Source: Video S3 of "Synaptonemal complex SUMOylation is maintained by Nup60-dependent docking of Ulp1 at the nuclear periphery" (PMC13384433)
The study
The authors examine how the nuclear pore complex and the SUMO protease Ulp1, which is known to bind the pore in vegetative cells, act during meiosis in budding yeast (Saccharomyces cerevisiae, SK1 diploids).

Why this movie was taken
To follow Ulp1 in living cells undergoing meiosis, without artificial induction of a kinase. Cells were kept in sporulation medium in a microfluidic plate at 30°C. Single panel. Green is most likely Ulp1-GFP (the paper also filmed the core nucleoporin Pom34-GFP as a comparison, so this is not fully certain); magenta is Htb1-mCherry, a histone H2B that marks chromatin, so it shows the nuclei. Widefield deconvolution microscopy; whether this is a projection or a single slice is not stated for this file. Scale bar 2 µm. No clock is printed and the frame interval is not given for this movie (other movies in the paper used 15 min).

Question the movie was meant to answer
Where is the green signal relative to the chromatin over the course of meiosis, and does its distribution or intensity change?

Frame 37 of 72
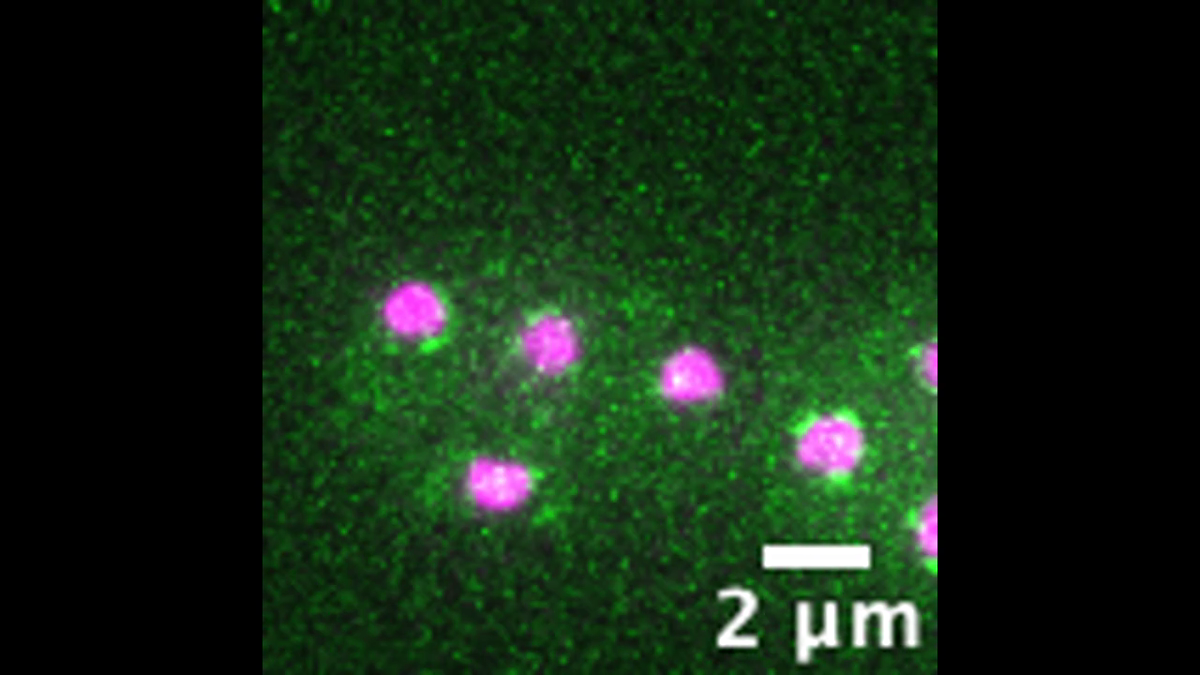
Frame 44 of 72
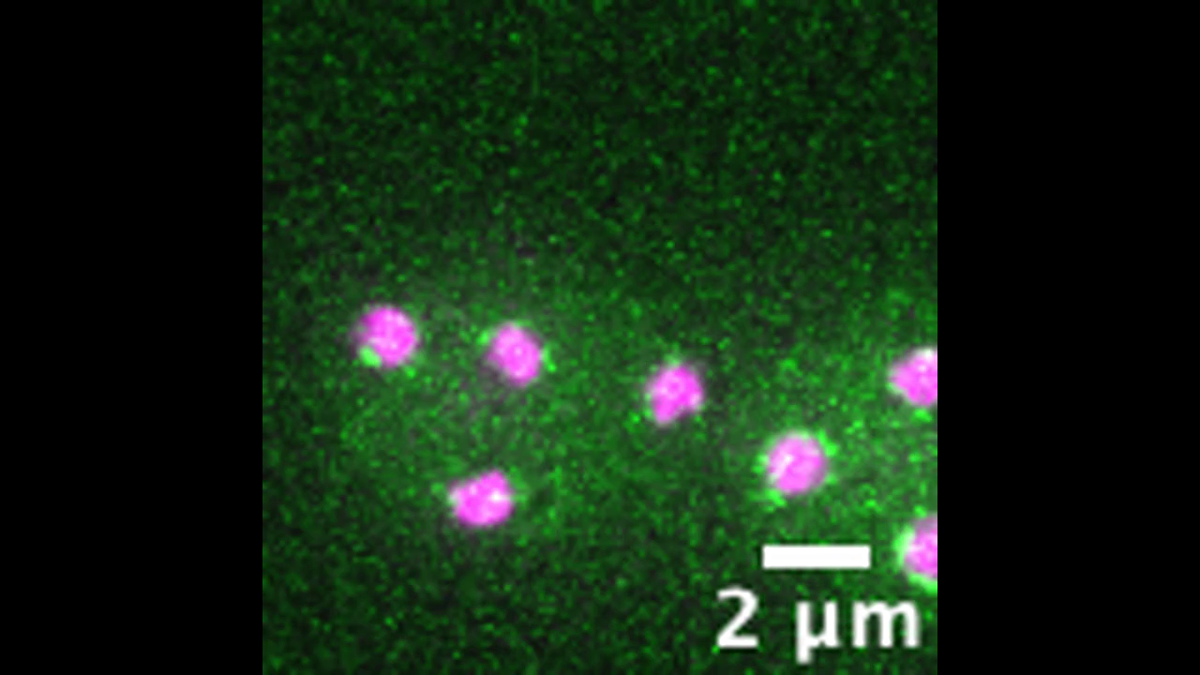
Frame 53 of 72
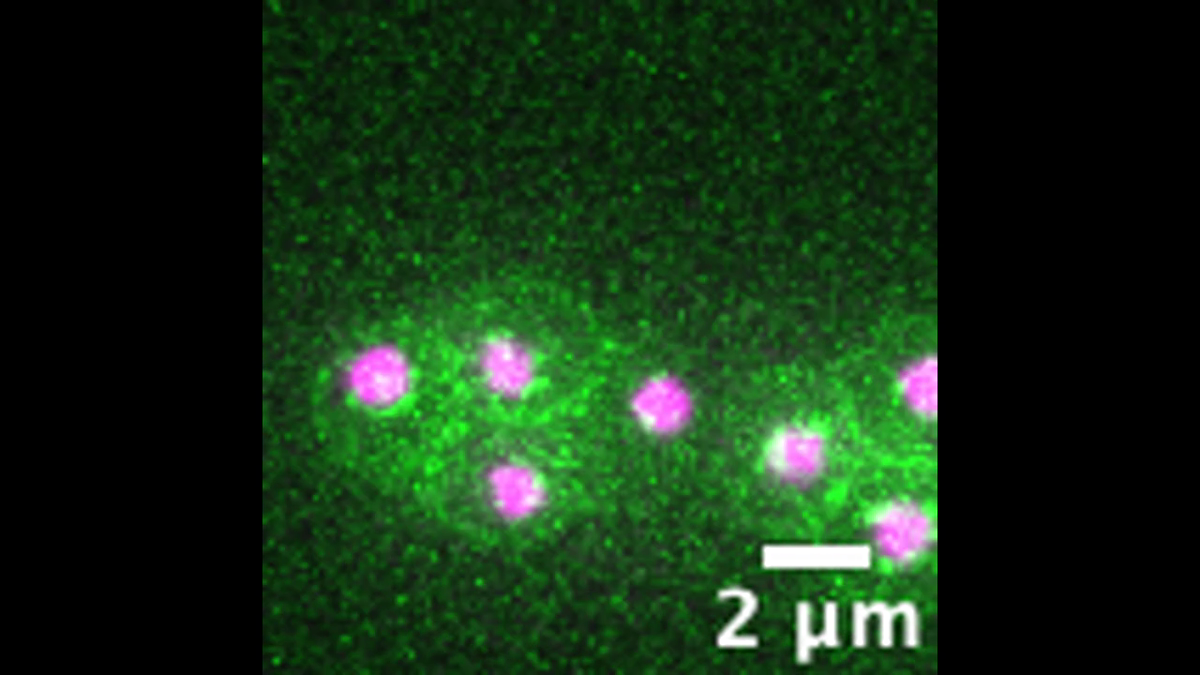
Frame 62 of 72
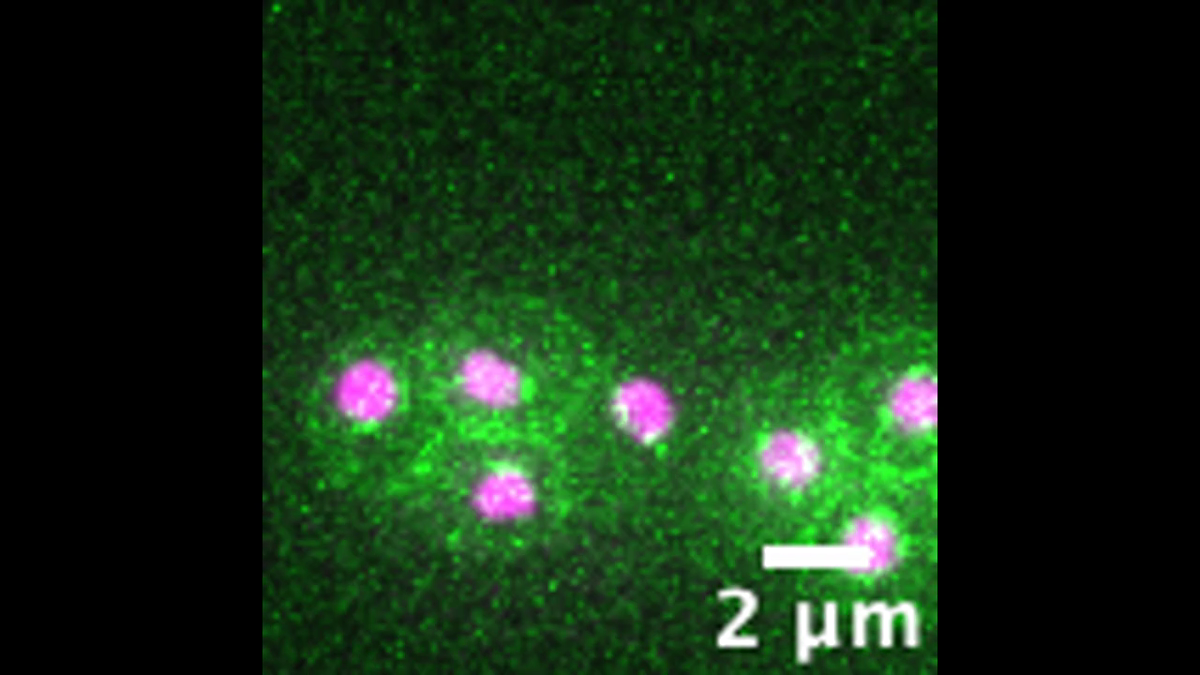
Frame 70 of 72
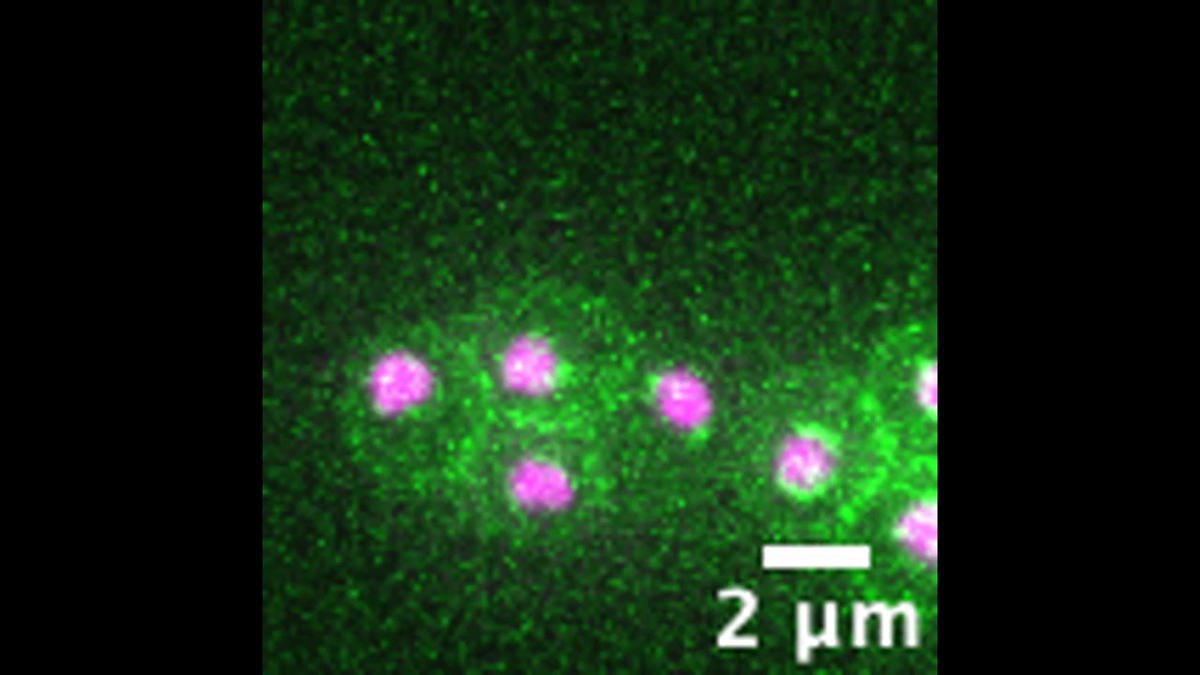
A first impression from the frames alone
Spores move inward in the same step as the Ulp1-channel brightening, apparently in both asci. Seen in frames: in the main cell the central and lower nuclei close from about 3.2 to 2.4 µm between frames 52 and 53, as the diffuse signal jumps. The neighbour appears to do the same in its own brightening step: its two outer siblings look clearly closer at frame 49 than at frame 47, by roughly 0.5 to 1 µm by eye, and the nearest and lower siblings keep closing to about frame 57. The notes tied inward movement to brightening only in the main cell. Inference: a large compartment that props the spores apart loses its volume or turgor when its contents are released, so brightening and collapse would be two readouts of one rupture. Mother vacuole lysis is the leading candidate from established knowledge. The neighbour's nuclei are partly cropped, so its distances are approximate.

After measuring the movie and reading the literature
Yeast spores snap together when green signal jumps
In two of two neighbouring yeast cells in one movie, some of the newly made spores moved closer together in the same single frame in which the green signal suddenly jumped; a burst compartment between them is the likely but untested cause.

The cause is untested: no movie here marks the vacuole. What is seen, in 2 of 2 asci of one movie, is that some spores move together in the very frame in which the green signal jumps.

After meiosis a yeast cell packs four nuclei into spores and destroys what remains of the mother cell. In the main tetrad, between frames 52 and 53, the lower nucleus closes on the centre one from 3.17 to 2.34 µm and on the right one by 1.32 µm. The area spanned by the nuclei falls 27%, its largest drop in frames 14-72. Green between the spores rises from 99 to 167 while the background stays flat. In the cropped neighbour, upper and lower siblings close from 3.65 to 2.61 µm between frames 47 and 48, as green goes from 130 to 179. The five-frame stagger rules out drift, focus or scaling. The move is not a uniform collapse: three of six main distances do not change.

Both groups of nuclei spread on balance for 15 to 25 frames before the step. That suggests a swelling space that fails, but the main spread partly restores width lost at frames 21-27, a contraction without a green jump. A small green rise at frame 42 had no movement either.

The best candidate is programmed rupture of the mother vacuole. It is well documented, coincides with destruction of left-behind nuclear pores and has been called 'vacuplosion'. Afterwards, averaged images show round spores around a bright interspore X, and total green rises about 40%, settling near 30%. A similar X appears in one of two Zip1-GFP movies, so the green step should not be read as specific to Ulp1. That movie also has green steps without the X, and the red haze in the main movie did not show a lumen emptying. General mother-cell death or spore tumbling in a flat view remain possible, and death could follow rupture.

None of the five other movies can test spacing. Figure S3A, the montage of this experiment, stops 270 minutes after anaphase I, around frame 23, and the text passages read do not mention spore movement. The nearest paper opened, PMC6711709, follows vacuolar lysis but not, in the passages read, spore spacing; the primary rupture papers were not available. What is left as new is a possible mechanical trace of a known event in two asci. Imaging Vph1 with transmitted light in many asci would decide it.

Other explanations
1. Mother-cell death with loss of membrane integrity or turgor, from light or long culture, with increased autofluorescence: about 0.18. For: late timing, several green steps and a slowly shrinking outline in other1 (57.7->48.3 µm2). Against: abrupt step after net spreading, and no outline loss in the main movie. It could also follow vacuole rupture, so the two are not separable here. 2. Spore tumbling seen in a flat view: about 0.09. For: only 3 of 6 main distances change, the lower spore moves most (residual 0.92 µm from rotation plus scaling), and frame 27 has a 0.67 µm centre-lower drop without green. Against: in 2 of 2 asci the largest area drop falls in the green-jump frame. 3. Another shared cause, e.g. spore-wall swelling or breakdown of ascal cytoplasm: about 0.03. 4. Drift, splice or scaling artefact: rejected by the flat background and the 5-frame stagger.

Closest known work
Nearest: PMC6711709 (opened by keyword): same organism and stage, live imaging with Vph1; excluded nuclear pores and aggregates vanish at vacuolar lysis; in <25% of cells the vacuole crumples for over an hour first. Left as new: stepwise spore approach at the green jump, preceded by spreading, not mentioned in the passages read. PMC6993124 (opened by keyword): programmed vacuolar rupture, 'vacuplosion', as mother-cell autolysis; no spore movement in passages read. PMC9754704: pore remodelling in meiosis, no vacuole hit. PMC7529410 and PMC13720134, by keyword: gamete rejuvenation, no spore-spacing hit. Eastwood 2012 and Eastwood and Meneghini 2015, the primary rupture reports, were not found openly and not read; they could mention spore movement.

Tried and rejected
Uniform collapse of the tetrad: rejected, 3 of 6 distances unchanged. Shrinkage of the whole ascus outline: not seen in the main movie. Red haze as a lumen marker that empties: no clear change, counts against or is uninformative. Drift or scaling: rejected by stagger and flat background. Spore spacing in Zip1-GFP movies: pole foci judged too faint by eye to track. Nuclear-rim contrast falls after the step in most nuclei but not the right spore; confounded by brighter surroundings, not claimed.

